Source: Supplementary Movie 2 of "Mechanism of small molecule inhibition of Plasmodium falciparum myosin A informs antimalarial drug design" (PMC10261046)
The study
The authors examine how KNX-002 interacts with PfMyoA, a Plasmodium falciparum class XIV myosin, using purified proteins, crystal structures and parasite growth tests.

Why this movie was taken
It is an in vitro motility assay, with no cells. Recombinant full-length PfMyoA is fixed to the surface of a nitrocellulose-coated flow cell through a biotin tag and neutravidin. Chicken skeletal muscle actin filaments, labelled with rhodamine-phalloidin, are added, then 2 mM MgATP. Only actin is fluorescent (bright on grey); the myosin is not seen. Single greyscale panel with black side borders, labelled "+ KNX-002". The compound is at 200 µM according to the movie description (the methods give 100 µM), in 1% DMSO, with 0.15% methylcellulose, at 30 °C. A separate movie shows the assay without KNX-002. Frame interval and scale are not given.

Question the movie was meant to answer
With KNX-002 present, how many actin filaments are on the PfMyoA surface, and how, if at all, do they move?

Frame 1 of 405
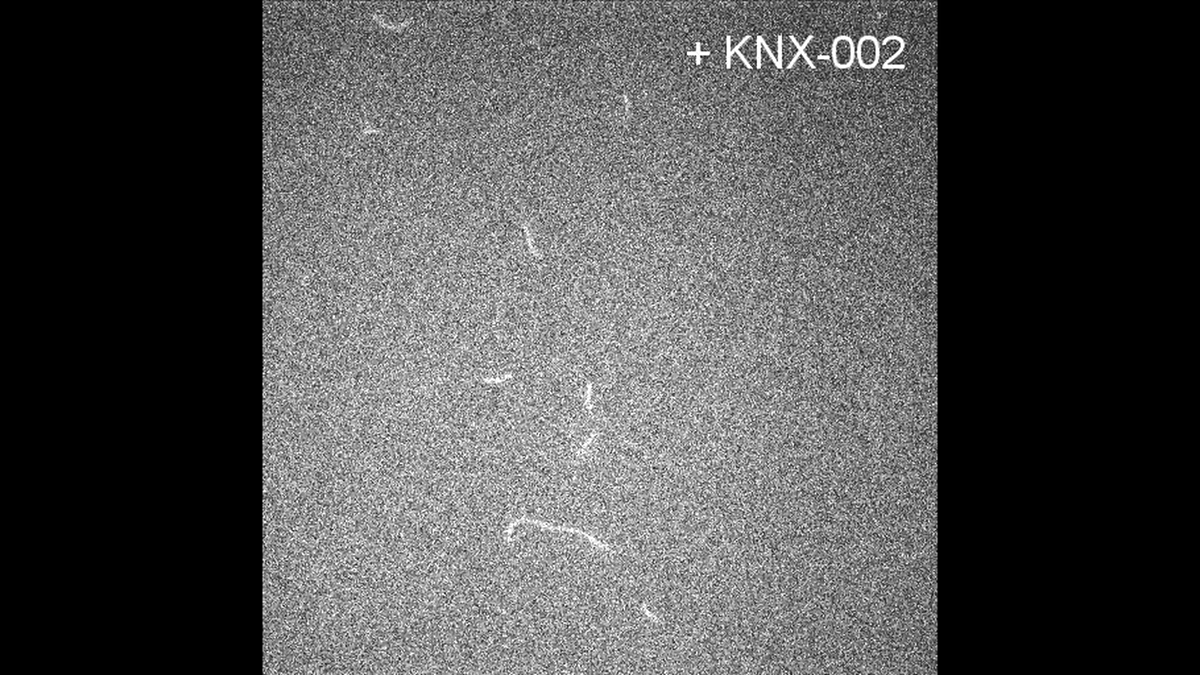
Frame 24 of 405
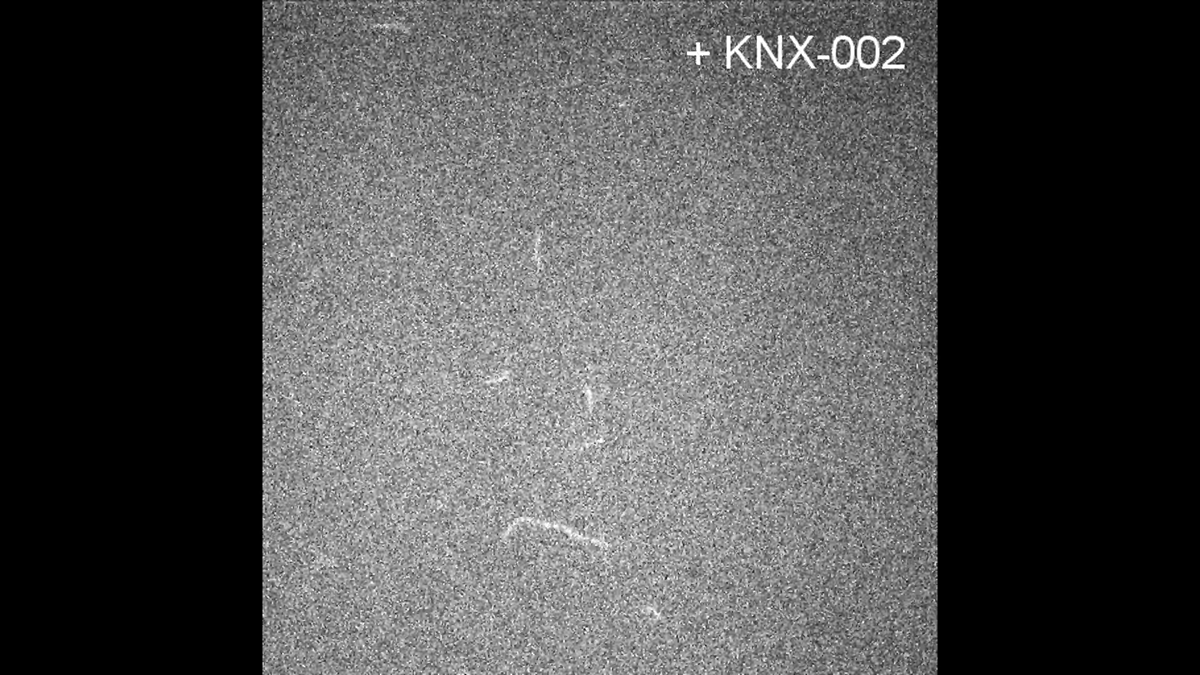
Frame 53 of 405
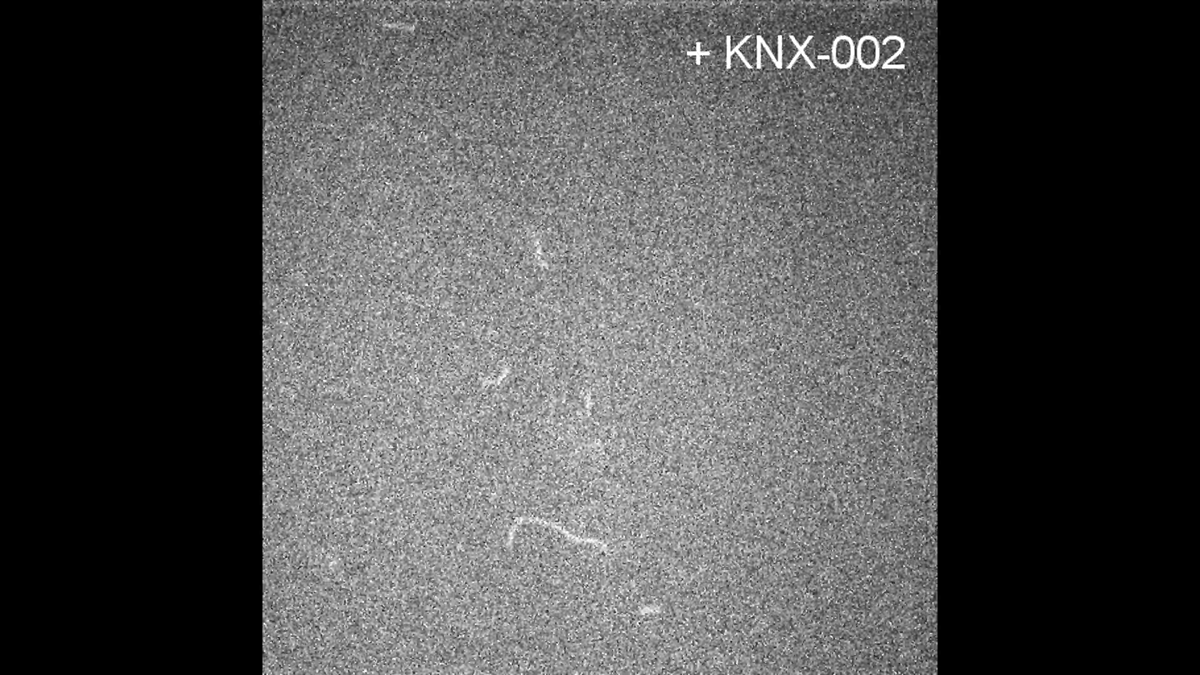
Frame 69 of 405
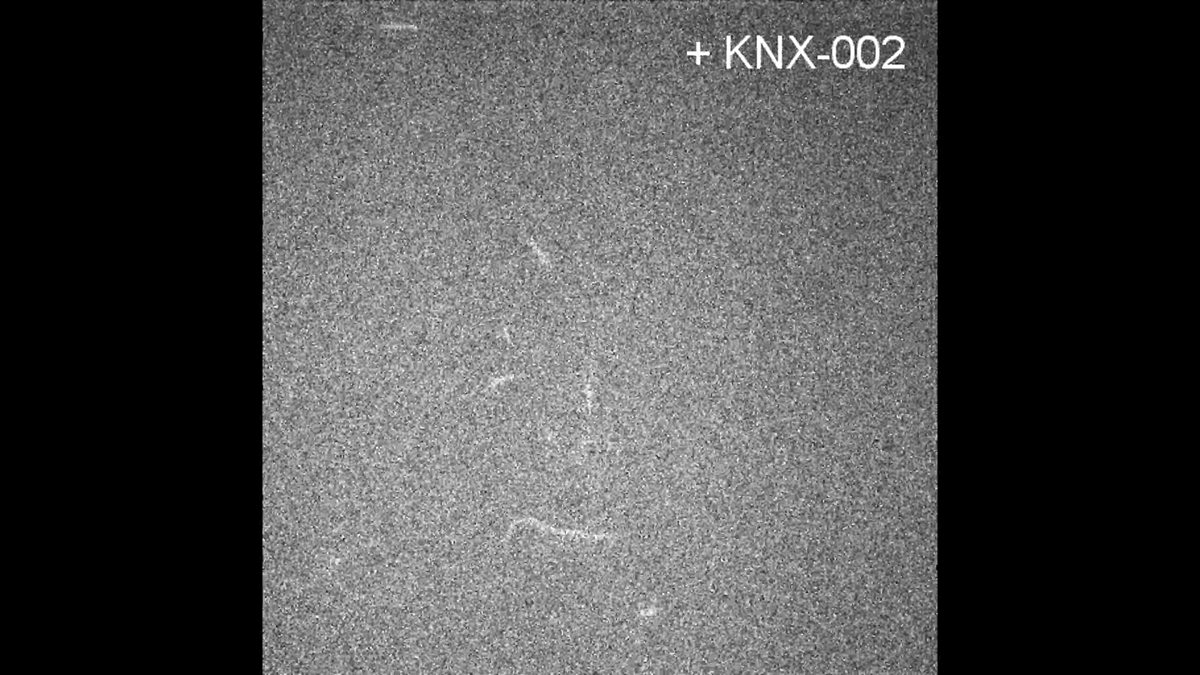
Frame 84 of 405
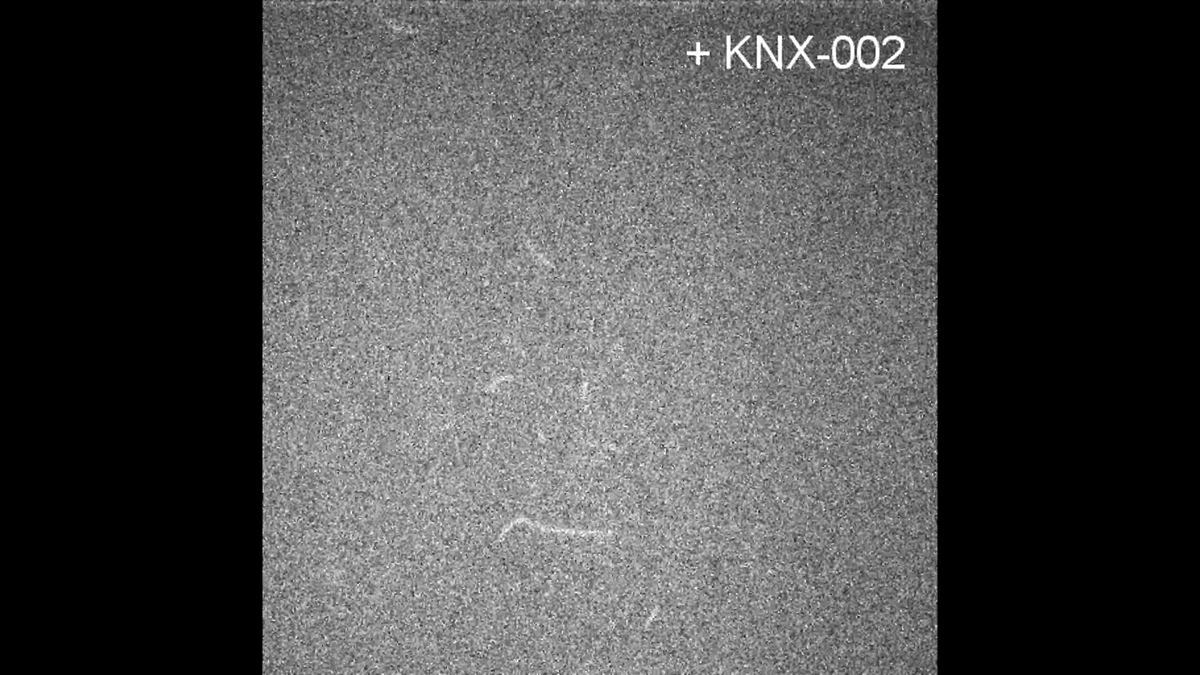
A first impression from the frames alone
Loosely held actin shows a common downward bias, as in a weak flow past a few anchors. Seen: the higher filament and the steep filament both creep toward the lower edge by similar amounts, though they differ sideways. The upper-edge filament turns until it hangs toward that edge. The long filament's hook points that way from 1 to about 197, and its opposite end mostly does from 243 on, with an upturn only around 220-233. In some late exposures the long filament is an arch with both ends trailing down. The level filament and the long filament's body stay put, so neither the stage nor the image is drifting. Inference: a slow flow could carry weakly held filaments and bend free ends downstream of firmer contacts. This would explain the creep without residual motor activity. Independent motors pushing filaments of random polarity should not share a direction. Few filaments are involved, so coincidence is possible.

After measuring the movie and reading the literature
Downward filament creep is weak; flow unproven
In one movie with the inhibitor, two of five short actin filaments creep toward the lower part of the picture and a third swings that way, but the two head in clearly different directions and parts of a long filament move up, so a gentle current is possible but not shown.

What could not be tested comes first. No tracers, free actin tracks, turned flow axis or second KNX-002 movie exist here, and my attempt to measure drift of faint background actin failed its own positive control. The cause of the creep is therefore untested.

What is seen is this. The file's 405 frames are 27 exposures, bleaching and with some codec carry-over. Of five short filaments, two travel downward beyond the error floor: the higher one 27 px right and 23 px down, the steep one 12 px left and 24 px down. Eight other tracker settings agree, and injected stationary rods wander 7 px at most. A third, at the upper edge, turns from horizontal to near vertical but is cut by the frame. The level and lower-right filaments show no resolvable downward travel. The stage is not drifting: the long filament's crest stays within 519-523 px.

The common direction is weaker. All five signs are downward, jointly beating a random walk (p=0.0003), but no single filament is firm and the direction was chosen after viewing; the three features not picked as downward movers give p=0.45. The long filament's ends lie mostly on the lower side, yet its mid-body rises 8 px and its right shoulder about 13 px, against the supposed current.

Flow predicts similar headings and alignment. The two creepers head 76° apart, more than slipping rods under one force should allow (inference; anchors could change this). The higher rod lay crosswise for a third of the movie and the lower-right rod swivelled without settling. Steps of different rods are not consistently correlated. A steady, very slow flow is still not excluded.

Residual motor sliding is not supported either. The higher filament's net path lies along its mean axis, and the authors told reviewers that slow motility survives KNX-002 at higher methylcellulose, but motion does not follow each filament's axis over time better than shifted controls.

The ordinary account fits best: filaments held by few weak contacts rock, swivel and slip, with a downward excess that may be chance (about 50%), flow (about 30%) or a few uninhibited heads (about 12%).

The source paper, the nearest known work, reports few filaments and no directed motion and says loose actin diffuses away. Its figures of this experiment show counts, not tracks. The uninhibited movie has no significant common heading. Only the measured creep of two filaments in one movie is new, and biological interest is low.

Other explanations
Weak flow past anchors (about 30%). The tests it needs (tracers, free actin, turned flow axis, motor-free surface) cannot be run on this material, and my substitute, drift of faint background actin, failed its positive control. For: 5 of 5 downward signs; long-filament ends mostly on the lower side; solution was exchanged to start motility (Methods). Against: the two creepers head 76° apart (41° and 117°), more than freely slipping rods under one force should (at most about 19.5° each side for mobility ratio 2; anchors or shear could break this); the higher rod lay across the supposed flow in exposures 12-20; 2 of 3 long-filament points move upstream; 2 of 5 rods show no resolvable downward drift.

Residual motor sliding (about 12%). The test it needs, displacement following each rod's own axis, did not support it: axis agreement ranks no better than time-shifted axes (0.57 higher, 0.11 steep), and one fixed direction fits as well or better (0.49 vs 0.38 higher; 0.44 vs 0.44 steep); rms angle 39-40° against 52° for random. For: the higher filament's net displacement lies on its mean axis (both 41°; axial 35 px, transverse 0.2 px), but the steep one moves 22.6 axial and 15.1 transverse; the authors report in peer review slow motility with KNX-002 at 0.5% methylcellulose, likely from a few uninhibited heads. Against also: the paper says no directed motion.

Stage or image drift (<3%): long-filament crest fixed to about 2 px.
Tracking artefact as sole cause for the higher and steep filaments (<5%): stationary injected rods stay within 7 px and eight other settings agree.

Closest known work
Nearest: PMC10261046 (opened, source): same movie; reports few filaments and no directed motion and, in review, diffusion of loose actin and residual slow motility at higher methylcellulose. Left as new: only the measured creep of 2 of 5 short filaments and the downward sign of all five in one movie, cause unknown.
PMC10185354 (opened by keyword): KNX-002 on Toxoplasma MyoA lowers the fraction of filaments moving and their speed; same compound and assay type, different motor; no common drift in the passages read.
PMC5524339 (opened by keyword): actin on active and non-motile myosin pauses and moves intermittently because of anchoring heads; different motor, no flow effect in the passages read.
PMC6445948 (opened by keyword): centroid noise in motility tracking; no flow in the passages read.
Searches for flow, drift or tethered filaments in this assay returned no closer paper.

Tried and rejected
Cross-correlating masked background to detect drifting faint actin: useless, codec residue locks the peak at zero and injected moving rods were not recovered. Axis following window by window: not better than time-shifted axes. The blurred neighbour near (340,440): its centroid shows no downward shift (445 to 441, clipped window); a wide-window rod fit jumps to the steep filament from exposure 15, so it is weak evidence. Sliding of the long filament along itself: the left hook fades and a right hook appears, but block extents are too noisy. Speed calibration against Movie 1 needs equal scale and timing, neither given; not used.

